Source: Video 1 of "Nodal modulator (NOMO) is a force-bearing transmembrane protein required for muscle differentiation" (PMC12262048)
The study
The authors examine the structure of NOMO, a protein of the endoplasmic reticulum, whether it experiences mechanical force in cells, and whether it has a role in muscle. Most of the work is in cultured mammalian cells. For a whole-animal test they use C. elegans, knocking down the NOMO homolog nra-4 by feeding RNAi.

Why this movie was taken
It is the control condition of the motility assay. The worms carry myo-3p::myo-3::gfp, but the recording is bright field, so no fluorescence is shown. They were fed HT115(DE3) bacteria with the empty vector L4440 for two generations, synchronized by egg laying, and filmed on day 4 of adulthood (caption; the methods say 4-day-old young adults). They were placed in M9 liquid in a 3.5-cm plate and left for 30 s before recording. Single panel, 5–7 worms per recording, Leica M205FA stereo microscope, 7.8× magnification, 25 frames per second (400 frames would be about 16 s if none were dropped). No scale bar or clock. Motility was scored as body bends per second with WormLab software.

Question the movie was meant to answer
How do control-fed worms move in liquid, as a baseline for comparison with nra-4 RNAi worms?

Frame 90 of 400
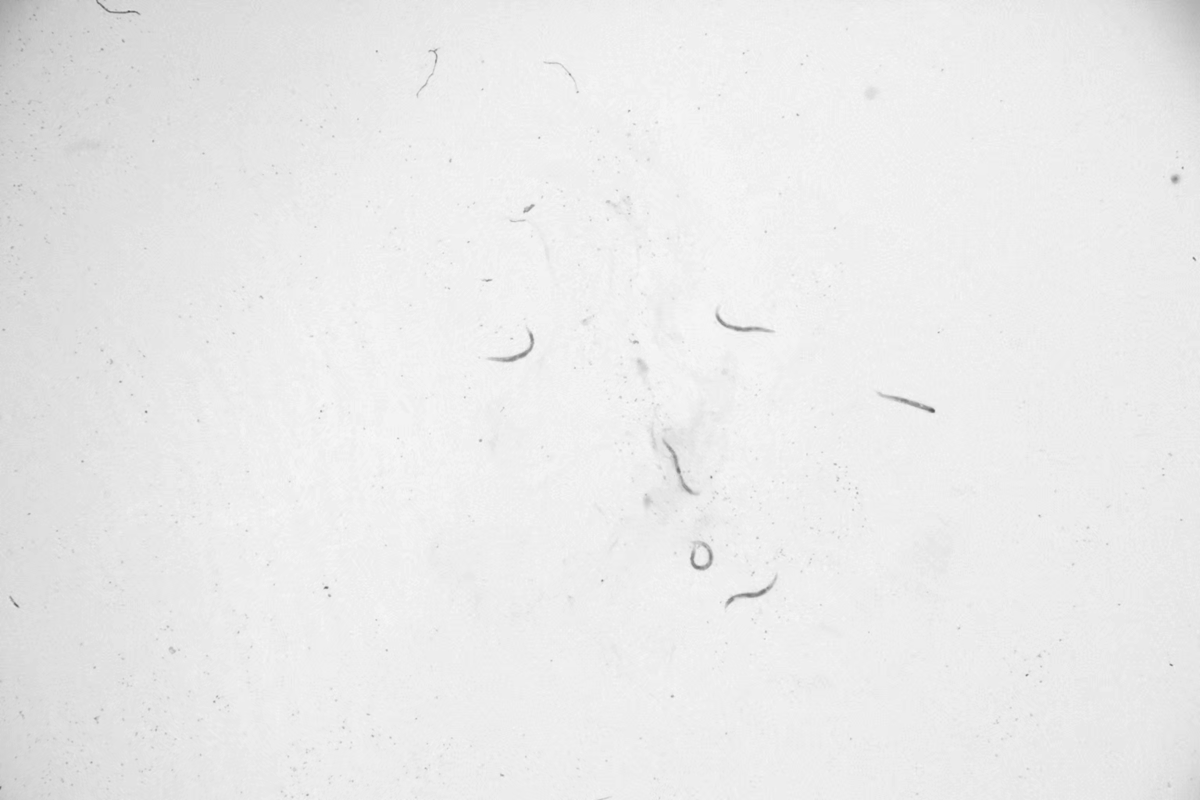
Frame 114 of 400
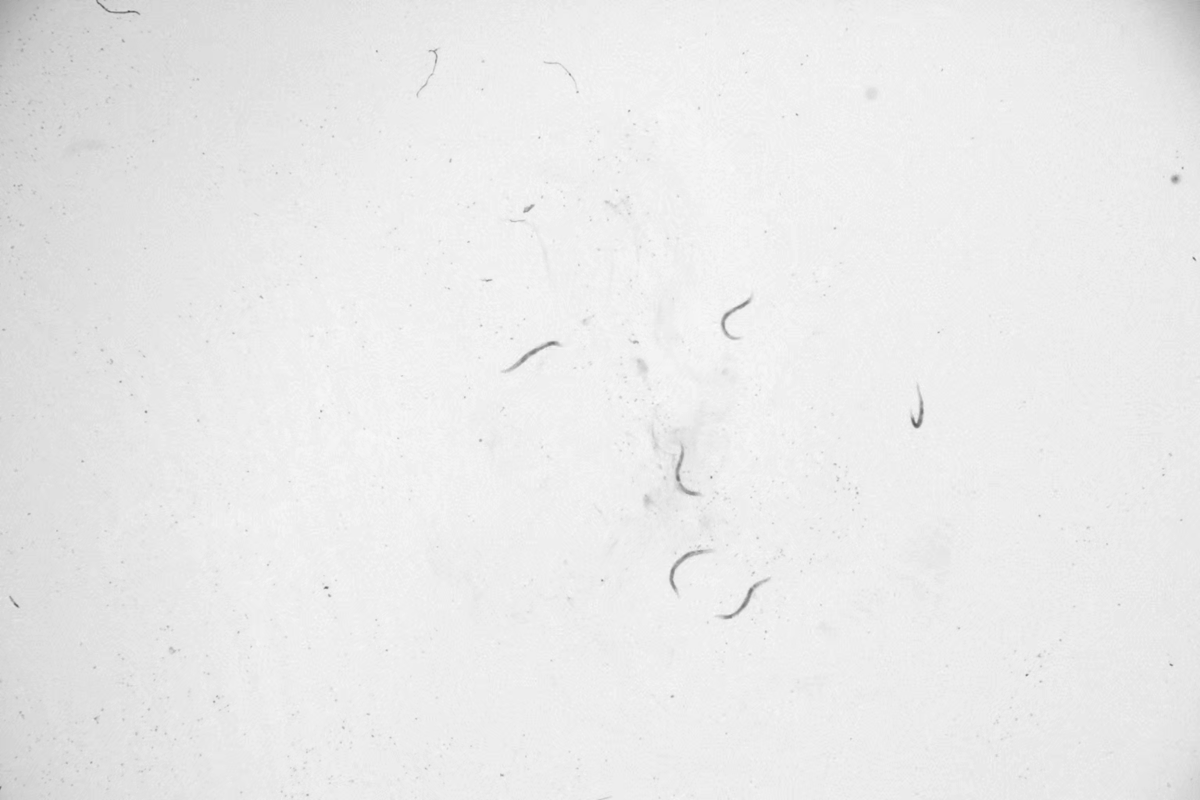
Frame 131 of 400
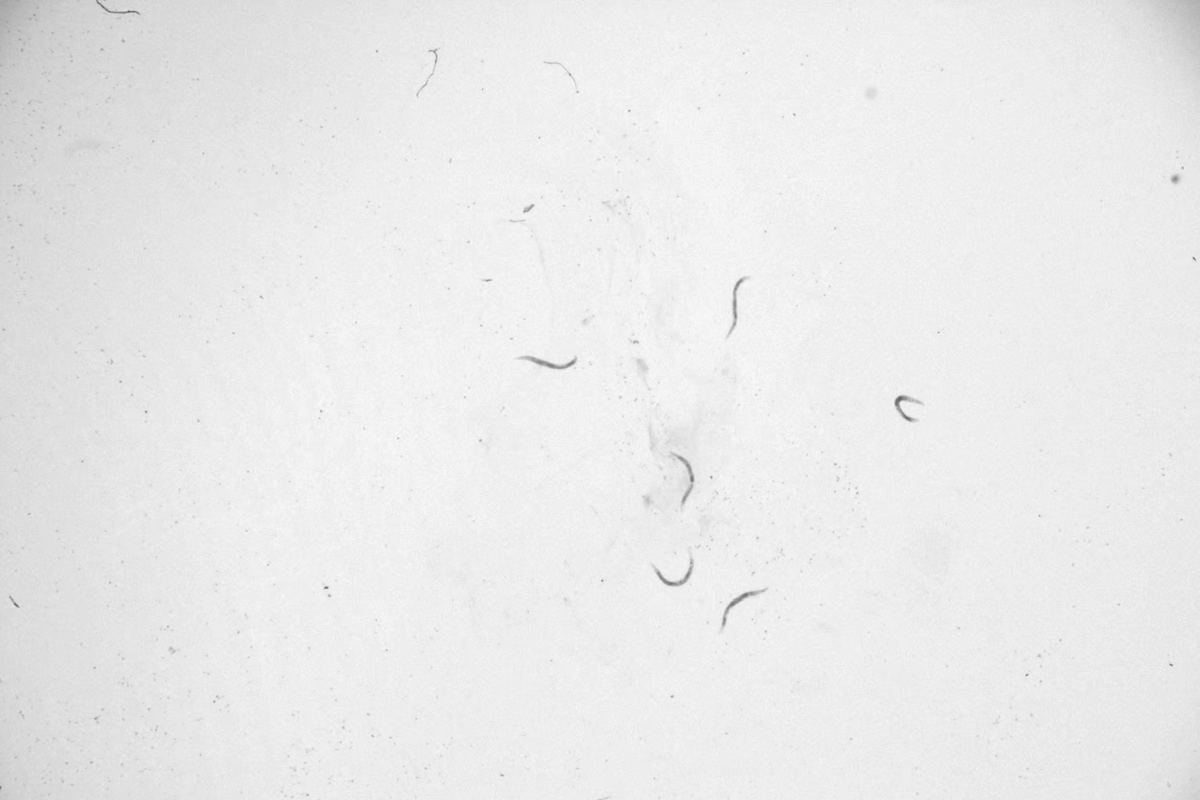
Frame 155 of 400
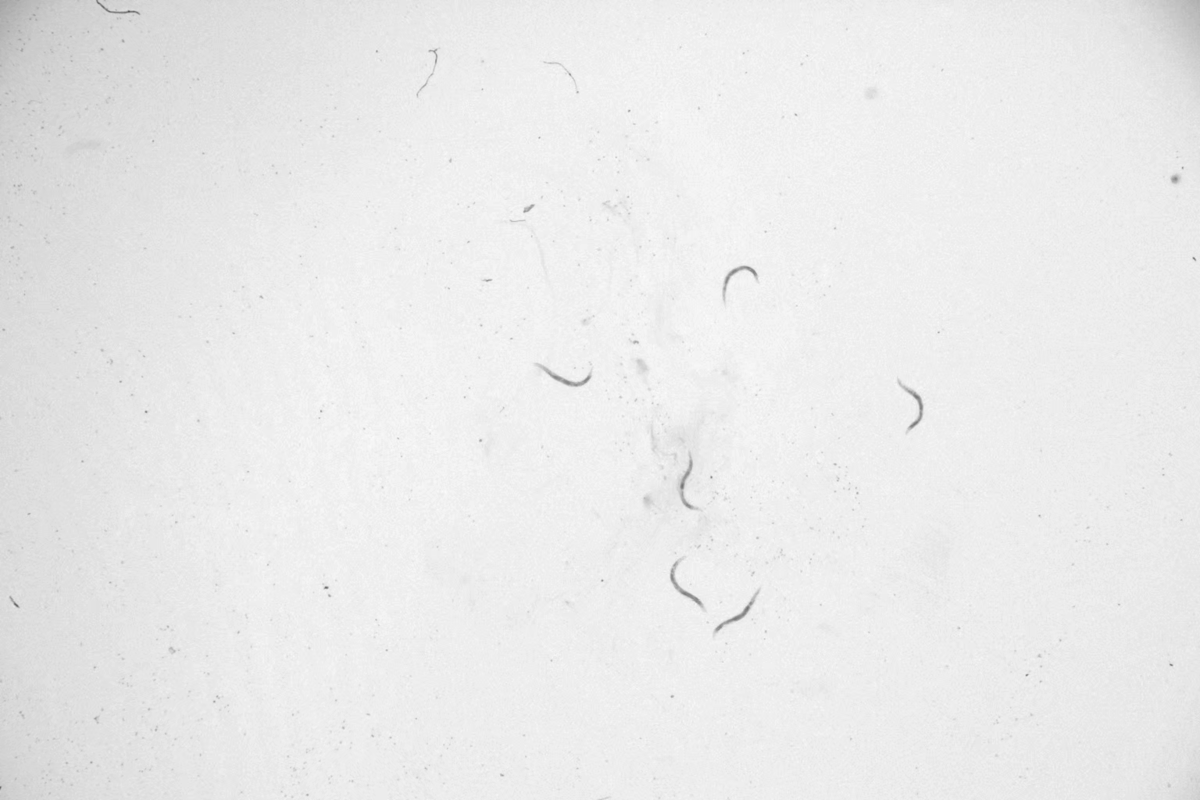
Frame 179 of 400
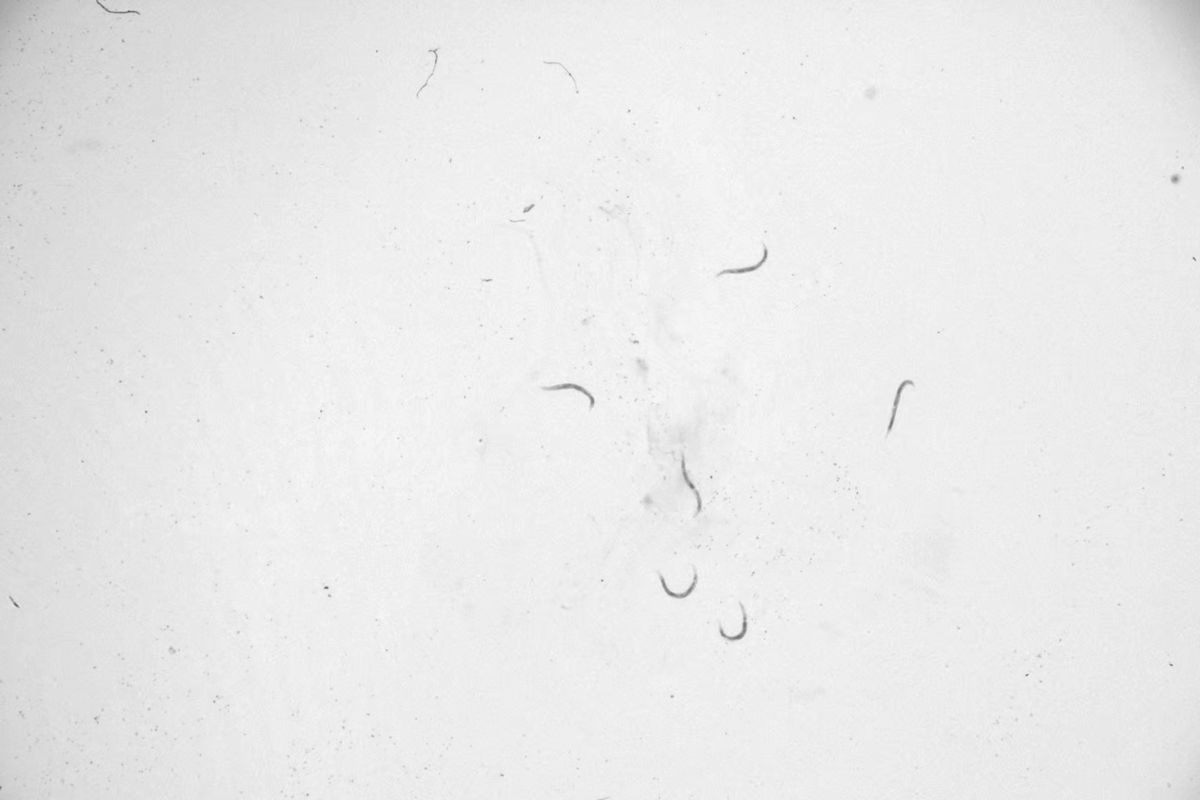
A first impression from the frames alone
One control worm coils repeatedly to the same side, and its coil bouts may recur about every 3.3 s. The notes and sheets place this worm's rings near frames 80-90, 160-172, 194, 217, 297 and 387-400, always toward the same body side. With the notes' times (about 3.4, 6.7, 7.9, 8.7 and 11.9 s, then about 15.4 s), the coils at 6.7-8.7 s form one bout, and the gaps between bouts are then all about 3.2-3.5 s if no frames were dropped. Between bouts it alternates normally near 2.3 cycles per second. This suggests, by inference only, a slow process with a refractory time that periodically switches the circuit into a turning state, rather than random single turns. A constant apparent side also implies that the worm did not roll over between coils. Only three gaps support the regularity, and the last coil may have been caused by contact.

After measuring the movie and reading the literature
One swimming worm coils repeatedly; rhythm unproved
One of six control worms repeatedly held itself curled in a ring towards the same side of its body while swimming, but sixteen seconds of film cannot show whether the curls come at regular intervals, and curling of this kind is already a routine swimming measure.

The tests this claim needs most, minutes-long recordings and a visible vulva, cannot be run on these films. What follows concerns one animal.

Swimming C. elegans sometimes stop alternating and curl into a ring. One of six control worms did so repeatedly, holding five isolated rings for at least six frames, at 80-91, 163-170, 191-202, 211-223 and 292-299, with a shorter one at 308-311. From about frame 380 it forms another, wound round its neighbour. No other control worm holds more than one, though two reach the same bend depth briefly about twenty times. All five held rings, and eight of nine of any length, have one bend sign; the exception is an open bend near frame 141. Between rings it beats at about 2.3 Hz.

Whether the rings keep a schedule is undecided. Gaps from the end of one ring to the start of the next are 2.9, 0.8, 0.4, 2.8 and 3.2 s. Merging the middle three leaves 2.9, 2.8 and 3.2 s, but the same bouts start 3.3, 5.2 and 3.5 s apart. Allowing for choice of measure, grouping and worm, random placement matches this evenness in 17% of trials. Counting the brief ring at 308-311 lowers that to 3%, which speaks for pacing. Counting every ring or U raises the uncorrected figure to 41%. On simulated paced worms the test succeeded in 25-73% of trials, so it could miss a real rhythm. The last coil followed entanglement, although earlier touches gave no closed ring.

In the nra-4 RNAi movie five of seven worms make three or more held rings. Of four tested, none matches the control worm's evenness; two have bout onsets 2.7-3.8 s apart and two are scattered. Only one of the five is one-sided throughout, so constant side is not general. Rolls and tracking errors were not separated.

The paper's assay figure plots body bends per second only, and overlapping worms were censored. The nearest paper opened scores curling into an O or 6 as a swim measure. Crawling worms coil with a ventral bias, and most swimmers stay on one flank. A worm on one flank that coils ventrally would curl one way every time; here that is inferred.

I conclude that this is known curling, held unusually long and often by one control worm. Possible pacing at about 3 s is all that would be new, and I give it 12%. Isolated worms filmed for minutes would decide it: a narrow interval peak would support pacing, a broad or exponential spread would refute it.

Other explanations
(1) Slow periodic or refractory generator, about 12%, raised from my first draft: for, gaps of 2.8-3.2 s, corrected chance 0.028 with 308-311 counted, RNAi worms 2 and 4 nearest in interval; against, bout onsets 3.3/5.2/3.5 s, 0.169 with the original list, two RNAi worms scattered, last coil possibly contact-driven. (2) State of raised coil probability with no fixed period: a variant inside the best explanation, about 35% of the total; for, three rings within frames 163-223; against, clustering itself was not tested. (3) Contact caused the last coil, about 50% for that coil only: for, it winds round its neighbour just after crossing at 372-376; against, touches or overlaps near 325, 334-338, 346-348 and 358 gave no closed ring. (4) Dropped frames or tracking error, under 5%: no jumps in frame difference and shapes checked by eye; irregular acquisition cannot be excluded without a clock. (5) Side bias of non-ventral origin: not testable here.

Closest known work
Nearest: PMC4102393 (CeleST; opened at passages): curling of swimming worms into an O or 6 is scored as percentage of swimming time. Same behaviour; the passages read give no side or interval. What is left as new is only one worm's possibly even spacing, unproved. PMC5030097 (opened at passages): ventrally biased omega and delta coils in crawling worms, the two types independent in time; no periodic recurrence in the passages read. PMC12593005 (opened): most swimmers over agar stay on one flank, about 30% flip; does not treat coils. PMC7478975 (opened at passages): brief bent poses interrupt swimming, residence times follow a power law; scores stillness, not coils. PMC11146437 (opened at passages): says C. elegans inter-turn intervals are exponential, citing others; primary paper not opened. PMC2834598 (word search only, no match). Searches; none returned a periodic coil generator in swimming worms.

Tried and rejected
Went against my reading: counting the 308-311 ring makes gaps more even (2.88, 2.76, 2.76 s; chance 0.003 to 0.028 by test), RNAi worms 2 and 4 have bout-onset intervals of 2.7-3.8 s, and the test has only 25-73% power. My first draft called the RNAi intervals scattered with no shared value; that held for one measure and is withdrawn. Went against the first reader: 0.169 after free choice of worm, 0.41 for all ring/U events, unequal bout onsets. Frame repeats or splices: none. The first centreline run ended before saving the RNAi movie and was repeated at lower sampling. Side tallies of any duration: control worms 0, 2, 3 and 5 are 18 of 19, 7 of 7, 16 of 21 and 7 of 7 to one tracked side; RNAi worms 1-5 are mixed. Control worm 3 and RNAi worm 2 tracks looked unreliable. Opposite-sign rings in control worm 0 at 394-400 and RNAi worm 4 after an end-on posture at 126 may be rolls, coils led by the other end, or tracking errors.

